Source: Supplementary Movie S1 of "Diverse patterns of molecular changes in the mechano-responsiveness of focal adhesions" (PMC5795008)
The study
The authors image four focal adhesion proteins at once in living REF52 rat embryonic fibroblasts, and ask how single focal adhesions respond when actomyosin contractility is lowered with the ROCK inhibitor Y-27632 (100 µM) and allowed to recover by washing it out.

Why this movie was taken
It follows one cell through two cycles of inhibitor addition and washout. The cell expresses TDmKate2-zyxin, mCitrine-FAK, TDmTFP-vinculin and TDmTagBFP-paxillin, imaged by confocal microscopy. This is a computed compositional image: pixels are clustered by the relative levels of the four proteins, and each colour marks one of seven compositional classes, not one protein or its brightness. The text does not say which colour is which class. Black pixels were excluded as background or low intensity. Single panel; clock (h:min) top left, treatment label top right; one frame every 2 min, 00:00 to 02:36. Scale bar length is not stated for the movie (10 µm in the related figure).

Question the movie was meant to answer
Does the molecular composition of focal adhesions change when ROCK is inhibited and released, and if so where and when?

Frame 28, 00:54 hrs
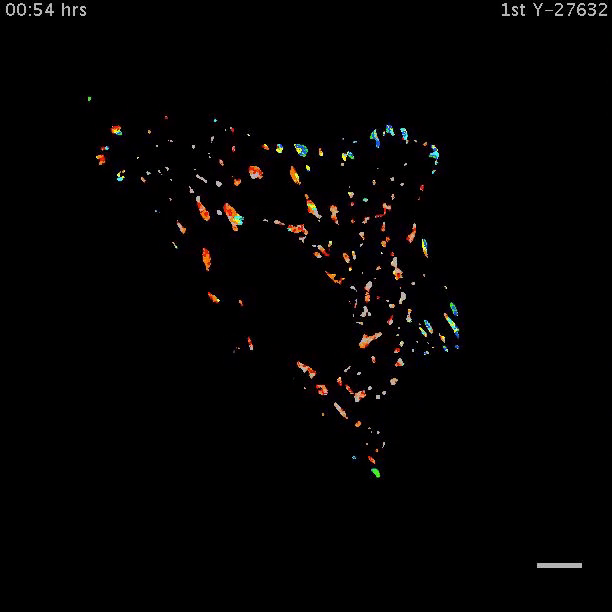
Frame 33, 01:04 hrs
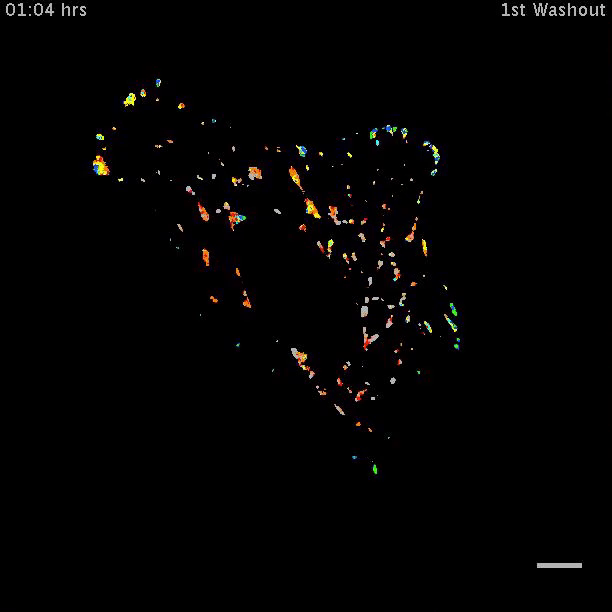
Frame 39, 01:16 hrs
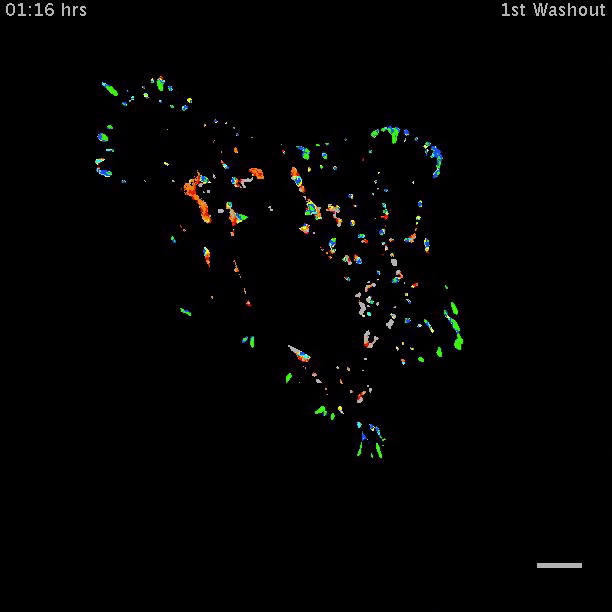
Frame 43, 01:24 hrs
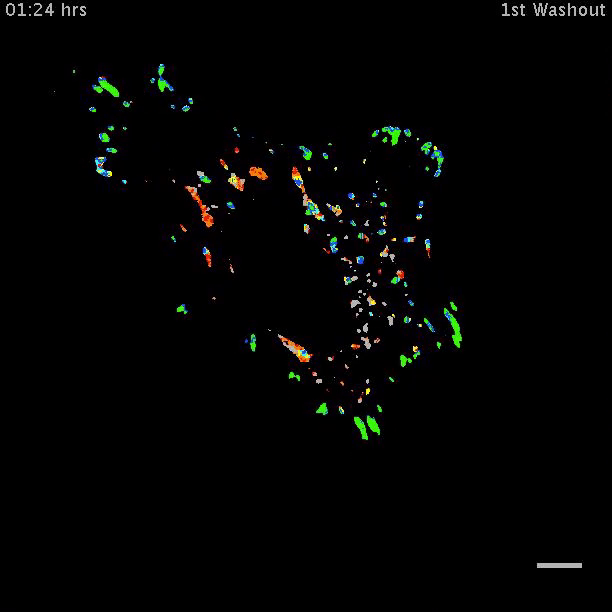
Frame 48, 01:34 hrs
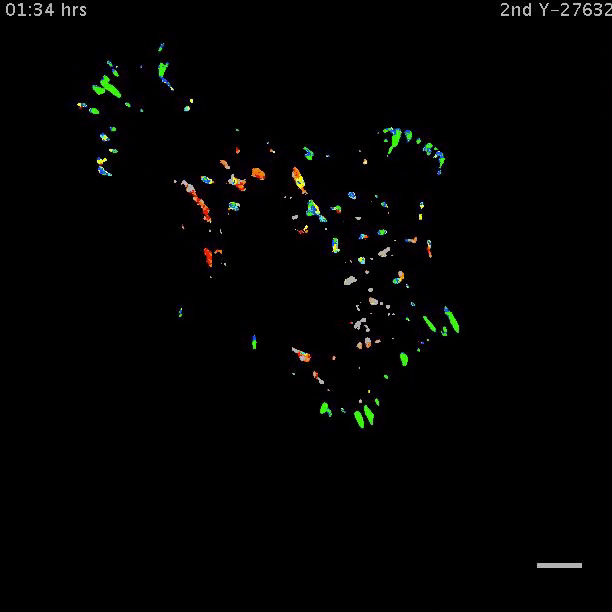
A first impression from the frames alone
One corner advances through drug and washout alike while the lower tip retracts. Seen: from about 00:52 new small sites appear beyond this corner. The arc of sites moves outward through the first washout, second dose and second washout, forming a rounded lobe with its own ring of marginal adhesions. The lower tip steps back in both recoveries. Known: my notes cite REF52 edges protruding under Y-27632 and retracting at once on washout (PMC4766498). This lobe is instead stabilised and rimmed with dominant-class adhesions. Inference: a low-tension pulse may have set a front-rear axis that restored contractility then kept. Spontaneous migration is the plain alternative.

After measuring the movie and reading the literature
One cell corner grows outward despite drug removal
In one fibroblast a single corner pushed out under a contraction-blocking drug and did not pull back when the drug was washed away, while the opposite tip retracted at each washout, but this full pattern was clear in only that one of five cells and there is no undrugged cell to compare with.

The tests that would settle the cause (vehicle, single pulse, membrane or GTPase sensors) are not available, and the cross-cell test came out against the general claim.

What is seen, in 1 of 5 cells: in S1 the upper-left corner is nearly still until 18 min into the first ROCK inhibition, moves out about 12 µm by its end and about 8 µm in the first washout, and reaches about 27 µm. It advances in steps, with a stalled left edge in part of washout 1 and a 1 µm step back of the top at 124 min. The lower tip is fixed in the first dose, retracts about 10 µm in the first washout, regains some ground late in the second dose and retracts about 11 µm in the second washout. None of the 13 directions gained in the first dose retracted in washout 1 or net in cycle 2, against 9/23 and 13/23 elsewhere. The rim became zyxin-rich in washout. Raw images confirm the lobe and its absence before drug.

The same test in the other cells does not repeat this. Net in cycle 2 the gained margin was spared in S5 (0/14 against 18/22) and partly in S4 (4/18 against 10/18), but not in S2 (10/15 against 9/21) or S3 (9/14 against 5/22). In washout 1, S5 went the other way (3/14 against 2/22).

The idea that the first pulse set the axis is not supported. Later gain lies 1, 93, 46, 67 and 4 degrees from first-dose gain. A bias before the drug is a simpler common cause: untreated gain leans towards the first-dose side in 5 of 5 cells, closer than time-reversed gain in all five. Yet it is weak: in S1 it equals the reversed gain in area, and shuffled frames do as well in 3-17% of draws; S5 depends on settings.

The best reading is a fibroblast extending one corner under low contractility, then holding it by maturing adhesions while contraction draws in its tip. Mechanism is inferred. REF52 protrusion under Y-27632 and immediate retraction on removal are known, as is variation along the edge (PMC4766498). What is left as new is one non-retracting region through two washouts in one cell. The source paper pictures its first cycle in Figures 3C and S4 without describing it; its other figures do not track edges.

Only adhesions are visible, so part of the early second-washout step may be adhesions filling in at an edge that had already moved.

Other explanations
1. The first pulse set an axis that was then kept (first reader), about 8%. For: later gain is 1 degree from drug-1 gain in S1 and 4 in S5. Against: 93 (S2), 46 (S3), 67 (S4), so a close match in only 2 of 5; drug-1-gained margin then retracts net in cycle 2 in 10/15 directions in S2 and 9/14 in S3; a prior bias would give the same match.
2. Spontaneous migration unrelated to drug, about 20%. For: no vehicle control; untreated edges already move in S2 and S5 (gains 254 and 325 µm²). Against: timing in S1, one cell.
3. Detection artefact, about 3% for the whole lobe. For: intensity threshold; sparse frames in drug 2. Against: raw four-channel images lack the lobe before drug and show it 28 min after drug and 28 min after washout. Part of the early washout-2 step may still be this.
4. Neighbour or substrate cue, about 9%. For: dim zyxin spots of apparent neighbours at top left and lower left; a static green speck ahead of the corner at 00:24-01:00. Untested.
Stage drift does not explain it: edges at 15-75 degrees changed by 25 px or less while the lobe moved over 110 px.

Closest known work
PMC4766498 (opened), nearest: REF52 cells, 30 min Y-27632 pulse, 2 min frames; protrusion in drug, edge retraction immediately on removal, adhesion density partly recovering; edge states were not homogeneous around the cell and analysis was gated on edges with robust dynamics. Same: protrusion in drug, tip retraction on washout. Left as new: one region that did not retract in two washouts, in one cell.
PMC5795008 (source, opened): pictures the lobe for cycle 1.
PMC10881163 (abstract only): fibroblasts make transient leading protrusions and abrupt tail retractions; no ROCK pulse.
PMC5863766 (abstract only): separates front protrusion from rear retraction at the start of migration; different cue.

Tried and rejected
Sector-by-sector correlation between phases gave weak, inconsistent values. Soft outlines failed in sparse frames, so convex hulls were used. Nucleus position did not predict drug-1 gain (111, 54, 92, 17, 159 degrees). My first report said S3 repeats S1; the direct test rejects this (drug-1-gained directions retracted 9/14 in washout 1 and 9/14 net in cycle 2), although its top runs to the frame border, which limits the measure. I also first said the lobe never moved back more than 1 px; the top edge moved back 5 px at 124 min. A check failed on a script error. Hulls miss concave retraction.

